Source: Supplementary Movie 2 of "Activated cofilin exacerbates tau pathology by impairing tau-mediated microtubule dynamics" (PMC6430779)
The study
The authors examine how cofilin, an actin-severing protein, relates to the microtubule-binding protein tau, using purified proteins, cultured cells, mouse models and C. elegans. One part follows mitochondria in axons of cultured mouse neurons.

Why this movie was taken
It is one of three matched movies (wild type, Tau-P301S, and Tau-P301S with one cofilin copy removed); this is the Tau-P301S one, from mice carrying mutant human tau. Primary neurons (cortical in the figure legend, hippocampal in the methods) were transduced with Mito-dsRed adenovirus at day 7 in culture, grown in microfluidic devices and imaged live on day 14 at 37 °C by fluorescence microscopy. Red marks mitochondria; the axon itself is not labelled. Single panel, a long narrow strip along a microgroove. The paper says time lapse over 10 min; the file has 36 frames, but the frame interval is not given. No clock or scale bar is visible, and which end faces the cell body is not stated.

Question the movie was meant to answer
Do mitochondria in these axons move over the recording, and if so how many, in which direction and how far?

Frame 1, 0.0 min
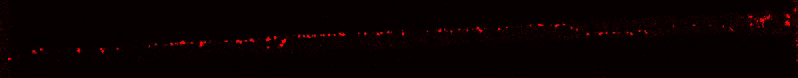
Axons of cultured Tau-P301S mouse neurons supply their distant stretches with ATP and calcium buffering by spacing mitochondria along their length, and Mito-dsRed shows only those organelles, so the unlabelled axons are traced by the mitochondria inside them. The organelles sit in a thin file along the microgroove, mostly as short, separate puncta, as is typical of axonal mitochondria. They are unevenly spread: closely spaced through the middle, sparse toward both ends, with larger clumps at one extremity that could be several mitochondria crowded together or in overlapping neurites. Slight sideways steps in the file suggest more than one axon may share the groove.

In healthy axons, kinesin-1 carries mitochondria outward and dynein returns them along microtubules, while many stay docked, for example by syntaphilin. Tau binds the same microtubules; the P301S mutation weakens that binding and promotes aggregation, and tau pathology has been linked to impaired transport elsewhere. The study asks whether cofilin contributes, so this recording tests how many mitochondria travel, which way and how far.

A single frame gives positions, not motion, so docked and travelling mitochondria cannot yet be told apart. Since the cell body's side is unknown, any movement can be called toward one end or the other, but not anterograde or retrograde.

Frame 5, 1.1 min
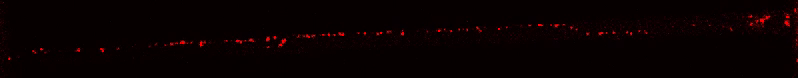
The mitochondria in this stretch of axon are holding their places: nearly every bright Mito-dsRed punctum keeps the same position and the same neighbours for the whole minute, including the closely spaced run through the middle and the isolated ones toward the sparse end. The clumps at the opposite extremity change slightly in outline but do not travel or shed an organelle, and a few dim puncta fade in and out without a track, as expected near the detection limit.

In other cultured neurons, motor-driven mitochondria typically cover tens of micrometres in a minute, so such runs should have shown up among the brighter organelles. These are therefore probably docked, for instance by syntaphilin, or have no productively engaged motors. Mutant tau could contribute by disturbing the microtubule tracks, but most mitochondria in healthy axons are also stationary at any moment, so one quiet minute does not establish a transport defect.

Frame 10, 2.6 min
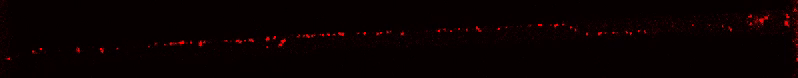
The mitochondria remain parked through a further minute and a half: the bright Mito-dsRed puncta keep their order and spacing along the axon, and none leaves a gap, passes a neighbour or arrives at a new site. The clumps at the crowded extremity flicker in outline from frame to frame, but they show no lasting displacement, fission or fusion.

Retention at the same sites for over two and a half minutes favours stable docking over brief pauses between runs, though a longer stall on the tracks would look the same. Anchoring by syntaphilin, motors that fail to engage and microtubules disturbed by mutant tau all remain possible, and Mito-dsRed cannot separate them. A few dim specks come and go, one of them twice at the same spot on the axon, but without a directional sequence, so they look like faint residents near the detection limit rather than traffic; very dim moving mitochondria could still be missed. So far the count of clearly motile mitochondria is zero, but only a wild-type axon can show whether that is abnormal.

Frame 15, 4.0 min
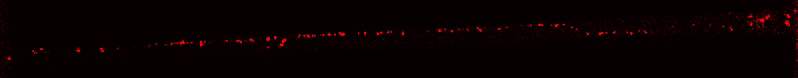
The mitochondria did not visibly move over this interval: the bright Mito-dsRed puncta keep their order and gaps from end to end, apart from a tiny shared shift that is drift of the field rather than transport. In the crowded end clump, two bodies briefly look bridged and then separate, but this is within frame-to-frame flicker and not evidence of fusion or fission.

Four minutes without a clear run toward either end could reflect docking, tracks obstructed for both motors, or an ordinary resident population with little traffic. It does not rule out a fault in a single motor, because in neurons inhibiting kinesin-1, dynein or dynactin alone can reduce mitochondrial movement in both directions [PMC8319186]. Sparse sampling is a weaker explanation: in the matched wild-type recording a travelling mitochondrion is drawn out into a streak along the axon, and each streak begins about where the last one ended. No such streaks bridge the puncta here, either in the dense middle or across the sparse gaps, so a fast bright organelle is unlikely to have passed unnoticed.

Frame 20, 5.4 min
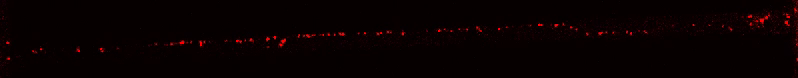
The mitochondria along the axon stay parked through the halfway point of the recording, keeping the same order and gaps. In the crowded end clumps the Mito-dsRed outlines still change from frame to frame, but the bodies keep their relative positions, so there is no sign of lasting fusion, fission or departure.

The one possible exception is at the extreme sparse end, where a bright punctum shows up in the latest frame beside the resident end mitochondrion, set off to one side of the file. The resident stays in place, so the newcomer is not that organelle displaced. It is a poor candidate for axonal transport: it is compact, whereas a fast mitochondrion in the matched wild-type recording is drawn out into a streak along its axon, and a similar bright speck lit the border of the field one frame earlier, about three times as far from the file. If the two are the same object, it moved across the axon's line rather than along it, as loose fluorescent debris would. A mitochondrion in a second, unlabelled neurite, or one that came into focus, remains possible, but one appearance without a track gives neither speed nor direction.

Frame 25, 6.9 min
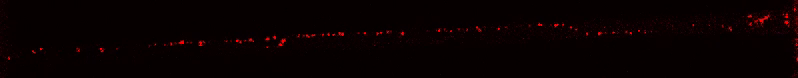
The mitochondria in this axon stretch stay at their sites for another minute and a half, and the one candidate for movement does not hold up. The extra punctum beside the resident end mitochondrion is gone by the next frame, does not return and never appears further along the file, so it supplies no track. A mitochondrion that briefly entered and left cannot be excluded, but debris drifting past, or a momentary focus change, is more likely.

The clumps at the crowded end keep their component bodies in place; the bridges between them thicken and thin within flicker, so no fusion or fission can be claimed. Nearly seven minutes at fixed sites makes brief pauses a poor explanation for most of these organelles. Long-term docking or persistently blocked motors fit better, but this movie alone cannot attribute either to mutant tau.

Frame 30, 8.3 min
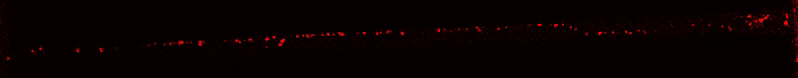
The mitochondria stay at their sites again: between 6.9 and 8.3 min the Mito-dsRed puncta keep their order and gaps, and no organelle crosses the sparse stretches toward either end. In the crowded end, the paired bodies narrow or lose a faint tail in single frames, but both remain where they were, so this is flicker rather than fission or departure.

The puncta also show no progressive swelling, fragmentation or loss, so nothing suggests that the axon is degenerating during imaging, which would be a trivial reason for arrest. This is only a partial check, because retained Mito-dsRed does not report membrane potential or ATP supply, and a weakened but intact axon could look the same. The resident population is therefore probably anchored or without effective motor drive. Whether mutant tau, acting with cofilin on the microtubules, adds to this still depends on the matched movies.

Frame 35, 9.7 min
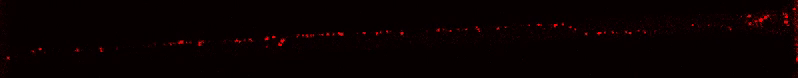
The mitochondria stay at their sites to the end of this interval, with the same order and gaps along the axon. Apart from a slow shift shared by the whole field, no bright organelle has a net displacement since the start of more than a small fraction of its own width. A faint punctum in the sparse stretch fades in and out at one fixed place, so it is probably a dim resident rather than traffic. The paired bodies at the crowded end change outline without separating or leaving.

For the movie's question, the count of clearly motile mitochondria is zero, so there is no direction or run length to report; brief shuffles that return to their start and very dim organelles could be missed. In other cultured cortical neurons about 20 to 25% of axonal mitochondria move [PMC4684147, PMC4930613], so no clear run among about 70 puncta over nearly ten minutes looks low. The matched wild-type and cofilin-reduced recordings do contain moving mitochondria. That fits mutant tau impairing motor access or microtubule tracks, but it is one field per genotype. Mitochondria also become more stationary as cultured networks mature [PMC6128875], and cortical neurons carrying a related mutation, P301L, kept a normal motile fraction [PMC4684147].

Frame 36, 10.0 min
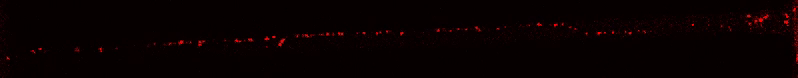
The mitochondria stay at their sites through this last interval, which closes the recording with no clear run in either direction. At the crowded end the paired bodies and their neighbours keep the same arrangement. One looks more elongated and a faint tail shifts, but this is no more than earlier flicker, so it shows neither fission nor the start of transport.

An engagement failure in either motor, obstructed tracks and anchoring therefore all remain possible. Tau-P301S could probably act through the first two, with cofilin perhaps contributing at the microtubules, but this movie shows only the absence of runs and not its cause.

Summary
Axons keep distant stretches supplied with ATP and calcium buffering by placing mitochondria along their length. Kinesin-1 and dynein move these organelles on microtubules, and anchors such as syntaphilin hold many in place. In this Tau-P301S axon stretch, about 70 puncta labelled with Mito-dsRed form an uneven file at 0.0 min, close together in the middle, sparse in places and clumped at one end. From 0.0 to 10.0 min the bright organelles keep their order and gaps; the only common movement is a slow drift of the field, which the matched movies share. Dim puncta fade in and out without a track, and the end clumps change outline without lasting fusion, fission or departure. A compact punctum beside the sparse-end resident at 5.4 min is gone by the next frame. A similar speck sat at the border, farther from the axon, one frame before it, so debris is more likely than transport. The organelles do not progressively swell or fragment, which argues against overt degeneration; those toward the sparse end dim by about a quarter, as in the cofilin-reduced movie, so bleaching or focus probably explains it. The population is therefore probably docked, lacking productive motors or on obstructed tracks. Mutant tau could contribute, but the movie does not show the cause.

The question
I saw no mitochondrion make a clear run, so the motile count is zero and there is no direction or distance to report. The frames at 0.0, 2.6, 5.4, 8.3 and 10.0 min show this best, because the same bright organelles occupy the same sites throughout. Apart from the shared drift, none has a net displacement of more than a small fraction of its own width. The movie answers the question clearly for sustained runs, fast ones included: in the wild-type movie a running mitochondrion leaves streaks that join up nearly end to end over about six successive frames, and nothing like this appears here. Brief shuffles that return and very dim organelles could be missed, and the frame interval is inferred. The unknown cell-body side would have prevented calling runs anterograde or retrograde. The wild-type and cofilin-reduced movies do contain moving mitochondria, which fits impaired transport with Tau-P301S and relief by less cofilin. They are also brighter and hold more puncta, with one field each, so a tau or cofilin effect needs more axons.

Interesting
First, mitochondria in the middle form a closely spaced series, separated by emptier stretches, that lasts throughout. They could be docked at presynaptic boutons or areas of high ATP demand. I am confident of the pattern but unsure of its meaning. Synaptophysin and syntaphilin co-labelling, with spacing compared to random placement, would test this.

Second, a few mitochondria remain just beside the main file near the middle. They could mark a branch point, a varicosity or a second axon. Their persistence is clear, but their location in the neurite is uncertain. A sparse cytosolic or membrane label would resolve it.

Third, the clumped mitochondria at one end change outline while staying put. Anchored mitochondria might be reshaping or exchanging contents, as in other cells, but focus and noise flicker are more likely, so my confidence is low. Photoactivating a matrix marker in one body and imaging faster at higher resolution would reveal exchange; a membrane-potential dye would show whether these mitochondria are healthy.

